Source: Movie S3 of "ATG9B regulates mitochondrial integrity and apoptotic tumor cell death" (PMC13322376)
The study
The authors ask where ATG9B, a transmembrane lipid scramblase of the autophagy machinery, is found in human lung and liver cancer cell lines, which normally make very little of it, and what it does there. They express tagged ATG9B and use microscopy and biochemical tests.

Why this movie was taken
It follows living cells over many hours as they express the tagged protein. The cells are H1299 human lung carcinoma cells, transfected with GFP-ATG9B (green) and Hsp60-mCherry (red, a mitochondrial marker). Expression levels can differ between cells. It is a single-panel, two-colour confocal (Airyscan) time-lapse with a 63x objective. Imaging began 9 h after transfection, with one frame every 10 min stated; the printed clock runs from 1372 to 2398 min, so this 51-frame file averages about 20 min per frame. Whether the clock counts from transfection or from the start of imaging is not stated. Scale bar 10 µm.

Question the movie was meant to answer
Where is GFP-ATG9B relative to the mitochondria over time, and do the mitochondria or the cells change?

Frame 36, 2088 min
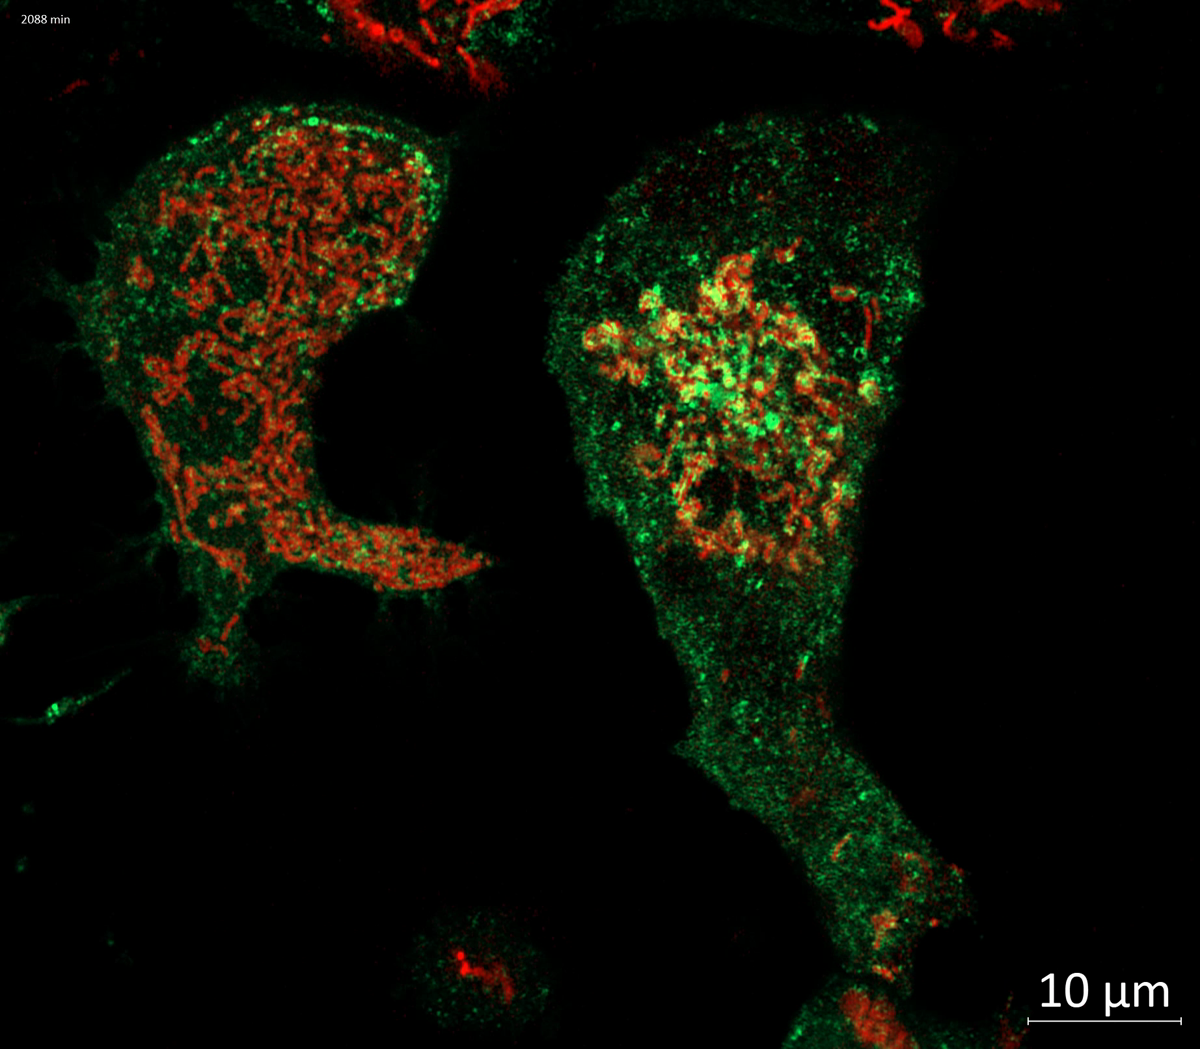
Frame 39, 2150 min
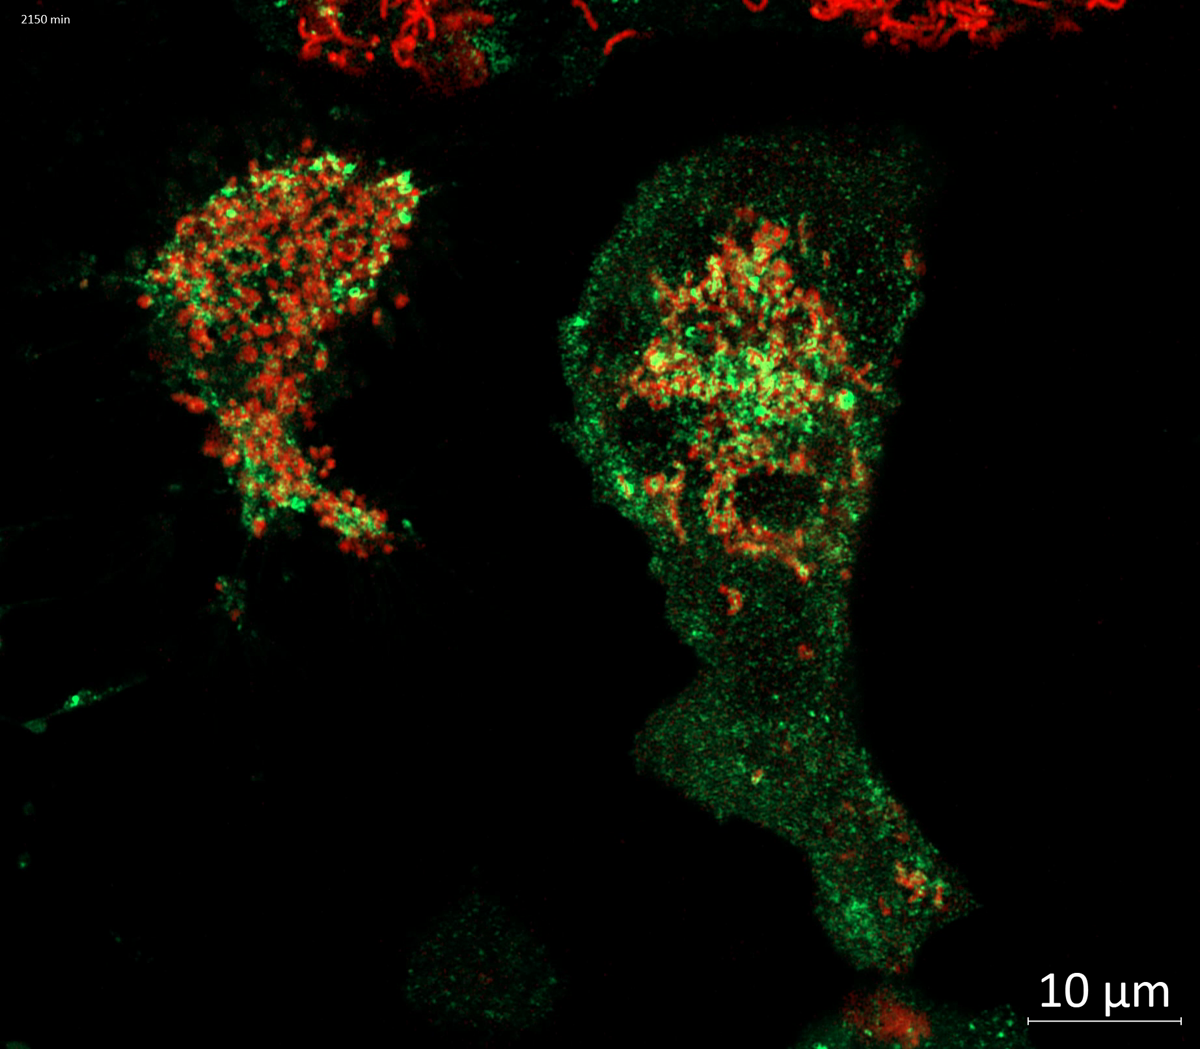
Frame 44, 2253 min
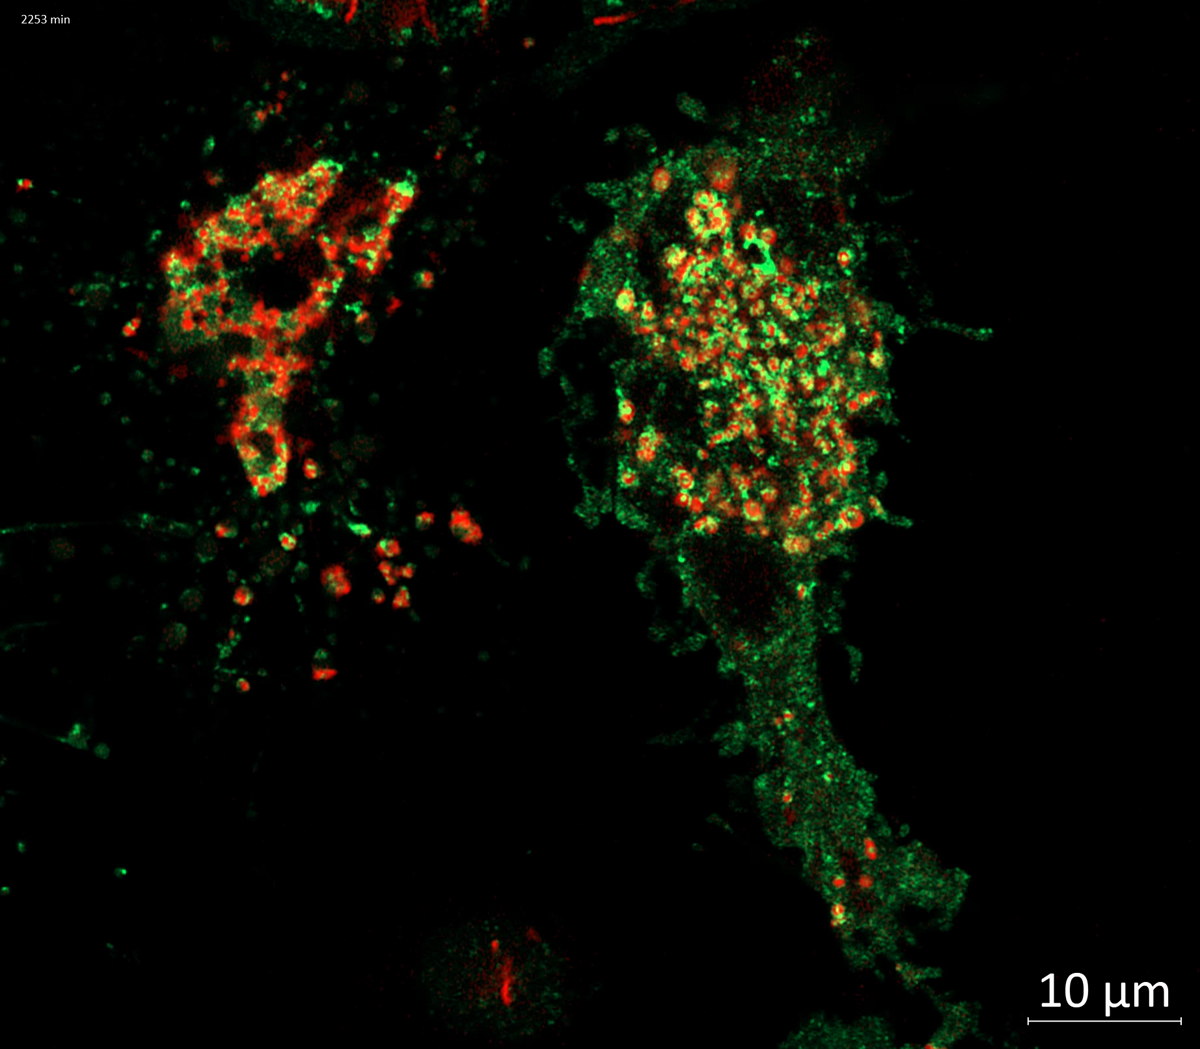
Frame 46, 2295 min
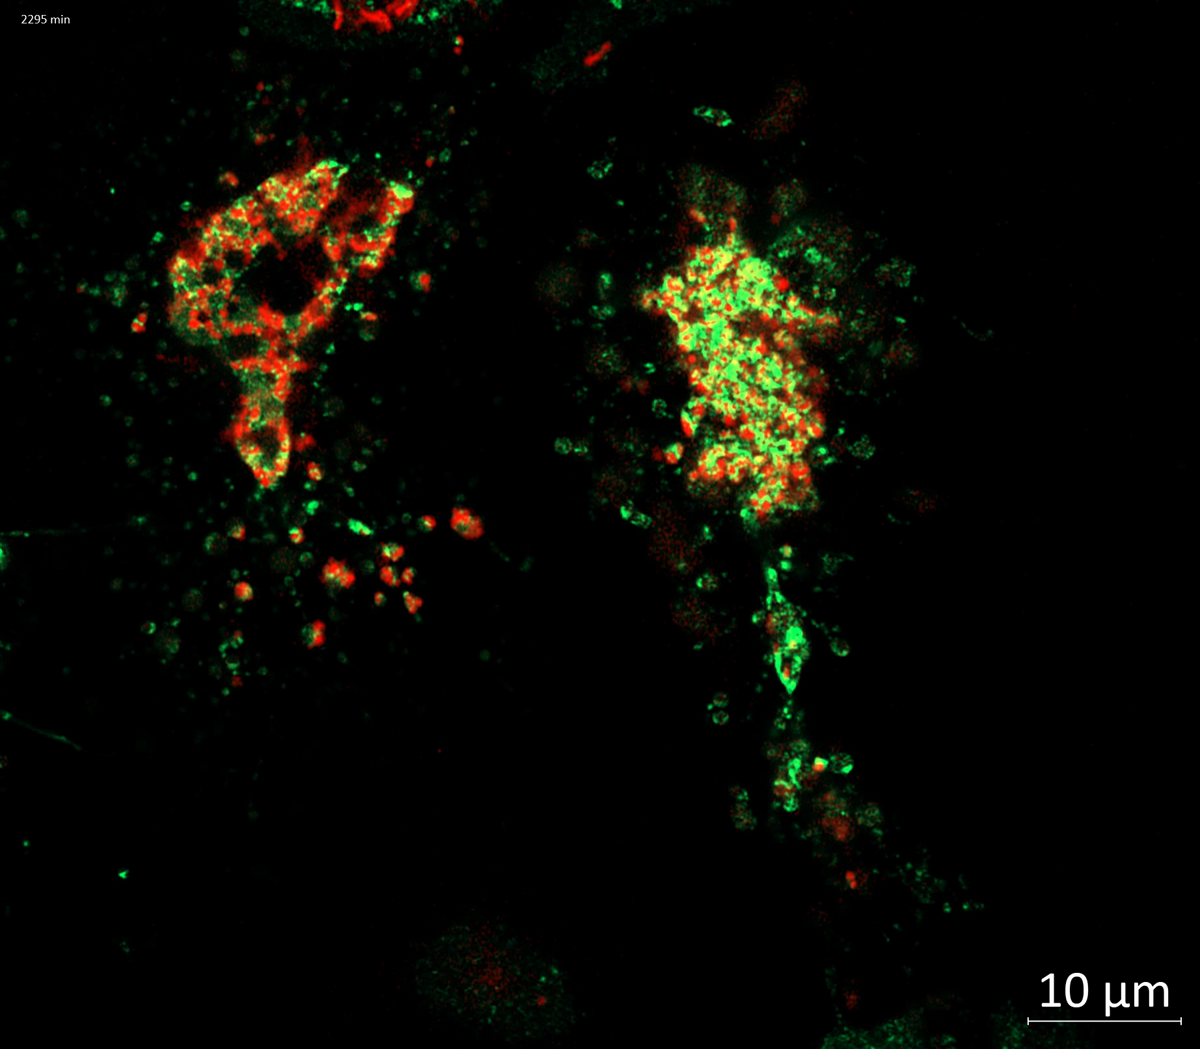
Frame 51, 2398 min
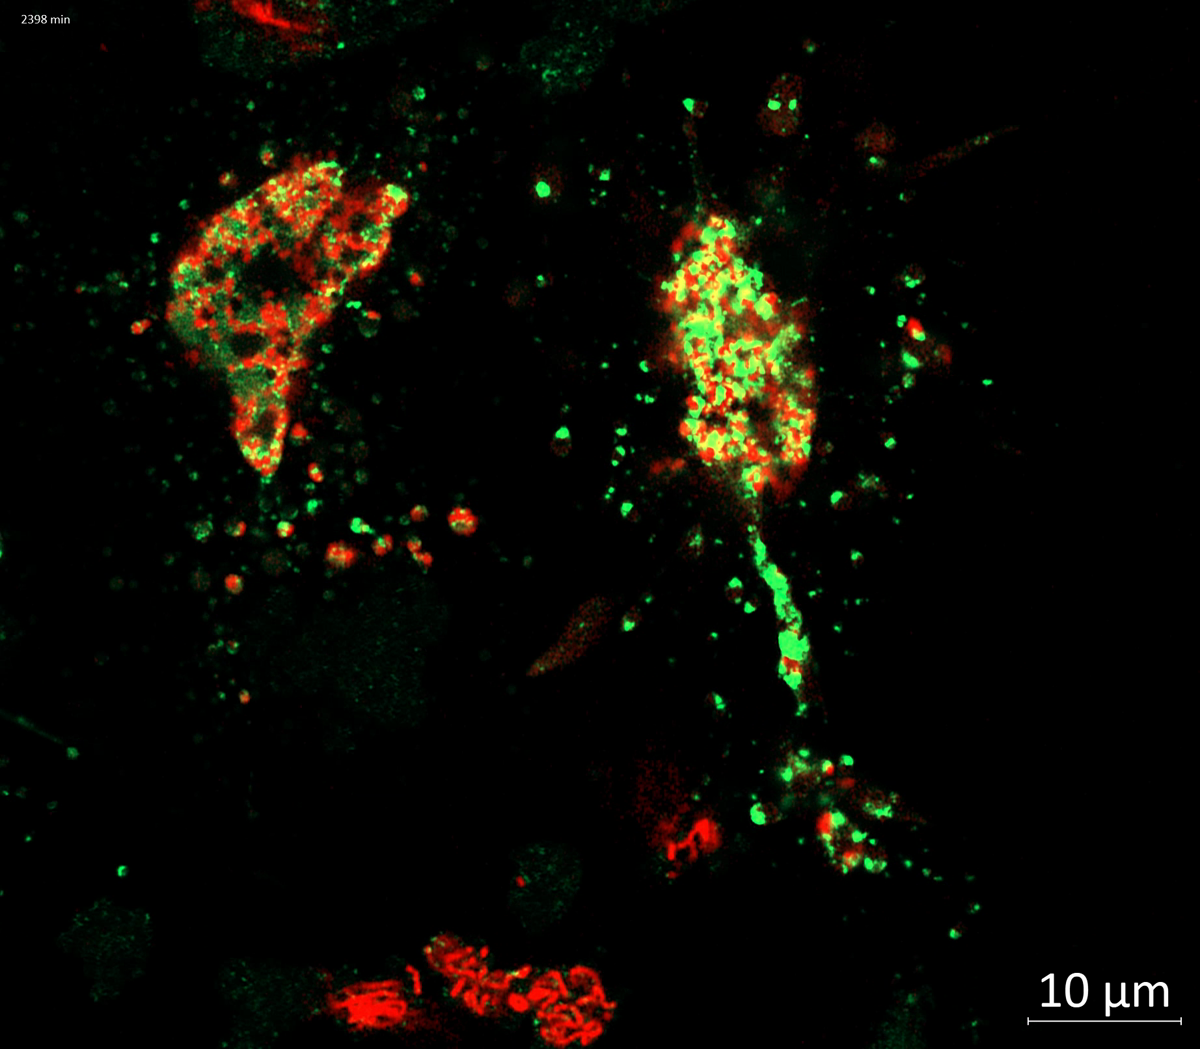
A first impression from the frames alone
The long-lived cluster loosens and sends out tubules shortly before collapse. Seen: at 2150 min the cluster is compact around a clear gap. By 2191 min the gap is partly filled, separate tubules radiate from the margin and long ones lie in the neck and tail. By 2233 min the mitochondria are shorter and spread through more of the body, and at 2253 min they are rounded. Inference: the organisation fails before the margin does. A brief elongation or dispersal phase may precede fragmentation, perhaps through changed microtubule tracks, loss of tethering or a stress-induced fusion attempt. ATG9B stays close to many mitochondria as clustering relaxes, so contact and clustering may be separable.

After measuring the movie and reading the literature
Brief mitochondrial tubules before one cell's death
In 1 of 3 dying cells that could be scored, thin mitochondrial tubes stretched out of a central clump during the last hour or so before the mitochondria broke into round pieces; whether this has anything to do with the death is untested.

The tests that would tie this to death (many dying cells against matched survivors, z-stacks, minute-scale frames, tubulin and potential markers) could not be run here. What follows rests on one clear cell of three scorable dying cells.

The broad cell keeps its mitochondria in a central cluster for about eleven hours and then dies abruptly. In frames 40-43 (about 2170-2233 min) thin mitochondria run from the cluster into the neck. Neck-band length is 16, 18, 28 and 14 um against 7.7 +/- 3.2 (maximum 12.5) in the previous 24 frames, then 4.6 um at 2253 min. The rise holds at a lower threshold; at a higher one only frame 42 exceeds the earlier maximum. Frames 13 and 15 had already reached 17-19 um, and long tail tubules appear in frames 24-34.

Loosening of the cluster is not clear. With protrusions removed, area and packing stay near their values just before. But hull and radius exceed their earlier maxima in all four frames, and core area does so slightly in frame 43. Protrusions and slow drift may explain this; slight spreading is not excluded. The gap fluctuates for hours and is larger at frame 43 than at frame 39, so it does not progressively fill. Network-wide elongation barely exceeds noise.

Mitochondria are short at 2233 min with the outline whole, and round at 2253 min with the surface breaking down. ATG9B had been enriched on mitochondria for many hours; its ratio is flat through the tubule phase, and its last rise, 2.1 to 4.0, comes with and after fragmentation. In the left cell the rise (1.65 to 2.50) falls in the same 20 min step as rounding. Shrinkage complicates these late values.

The dead neighbour shows no focus jump over frames 40-43; frames 39-40 and local height changes are not settled.

The left cell gives only a weak hint. A cropped dying cell in Movie S2 stays tubular until one frame before fragmenting, with no burst by eye. The vector movie was not measured.

Fig. 5H shows this field as stills and the text reports recruitment, fragmentation and blebbing, not the tubules. The nearest paper opened reports local elongation before fragmentation in TRAIL-treated tumour cells. What is left as new is one cell's tubules from an existing ATG9B-decorated cluster.

My reading (inference): ordinary tubule extension, about 55%; a real pre-death phase or a section change, about 20% each. Mechanism is untested.

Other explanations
1. A true brief dispersal or elongation phase before fragmentation (about 20%). For: timing, four frames in a row, larger hull and radius. Against: 1 of 3 cells; coherence 0.38 vs an earlier max of 0.37, so little network-wide elongation; S2 dying cell shows none by eye. Left S3 cell: longest outside object 4.6, 3.7, 5.0 um in frames 35-37 vs at most 3.3 in frames 14-34, but total only 7.6-18.8 um vs up to 16.9, and coherence does not rise.
2. Optical section or cell-shape change (about 20%). Cell area is 4-7% lower in frames 40-43 than in frame 39, so the body may thicken and bring other tubules into the plane. Against a whole-field focus jump: the dead left cell keeps sharpness 0.073-0.071 over frames 40-43 and frame-pair correlations 0.81, 0.88, 0.89, 0.92. Not settled for frames 39-40 (correlation 0.73, corpse still collapsing), nor for local height change.
3. Loss of ATG9B tethering (about 5%): the on/off ratio is flat in frames 40-43; tethering was not measured, and overlap at image resolution is not contact.
Stress-induced hyperfusion is a sub-case of rival 1 and is untested.

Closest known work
Nearest, PMC4673287 (opened by keyword passages): TRAIL-treated tumour cells show truncation with local mitochondrial elongation at 30 min, then fragmentation and clustering at 4-24 h; it also discusses stress-induced hyperfusion. Same: local elongation before fragmentation in dying tumour cells. Differs: other stimulus, hours not an hour, clustering last. Left as new: only that tubules extended from an existing ATG9B-decorated cluster in the last hour, in one cell.
PMC2778554 (opened): a mitochondrial DMPK isoform causes fragmentation, microtubule-dependent perinuclear clustering and apoptosis, filmed every 3 min. No tubule extension before death in the passages read.
PMC6851089 (opened): rapid apoptotic fragmentation after BAX recruitment completes; no prior extension in the passages read.
PMC7478960 (not opened, abstract only): KIF5B-driven mitochondrial tubulation in live cells, not linked to death.
PMC13336329 (not opened, abstract only): review of stress-induced hyperfusion.

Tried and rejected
First core definition was unstable (core area jumping between 16 and 159 um2) and was discarded. Component-length statistics merged the network and were not used. Whole-field focus jump tested with the dead left cell; the debris fibre was unstable (correlations 0.13-0.82) and not used. A check returned no output; rerun leaner as a check. Progressive gap filling rejected; clear decompaction not supported, but not excluded (hull, radius and frame 43 core area go the other way). S2 upper-left dying cell too cropped and saturated to score. Not run: the a check measure on S1, on S2 or on survivors. The window was chosen after looking and frames are autocorrelated, so no p value is given.

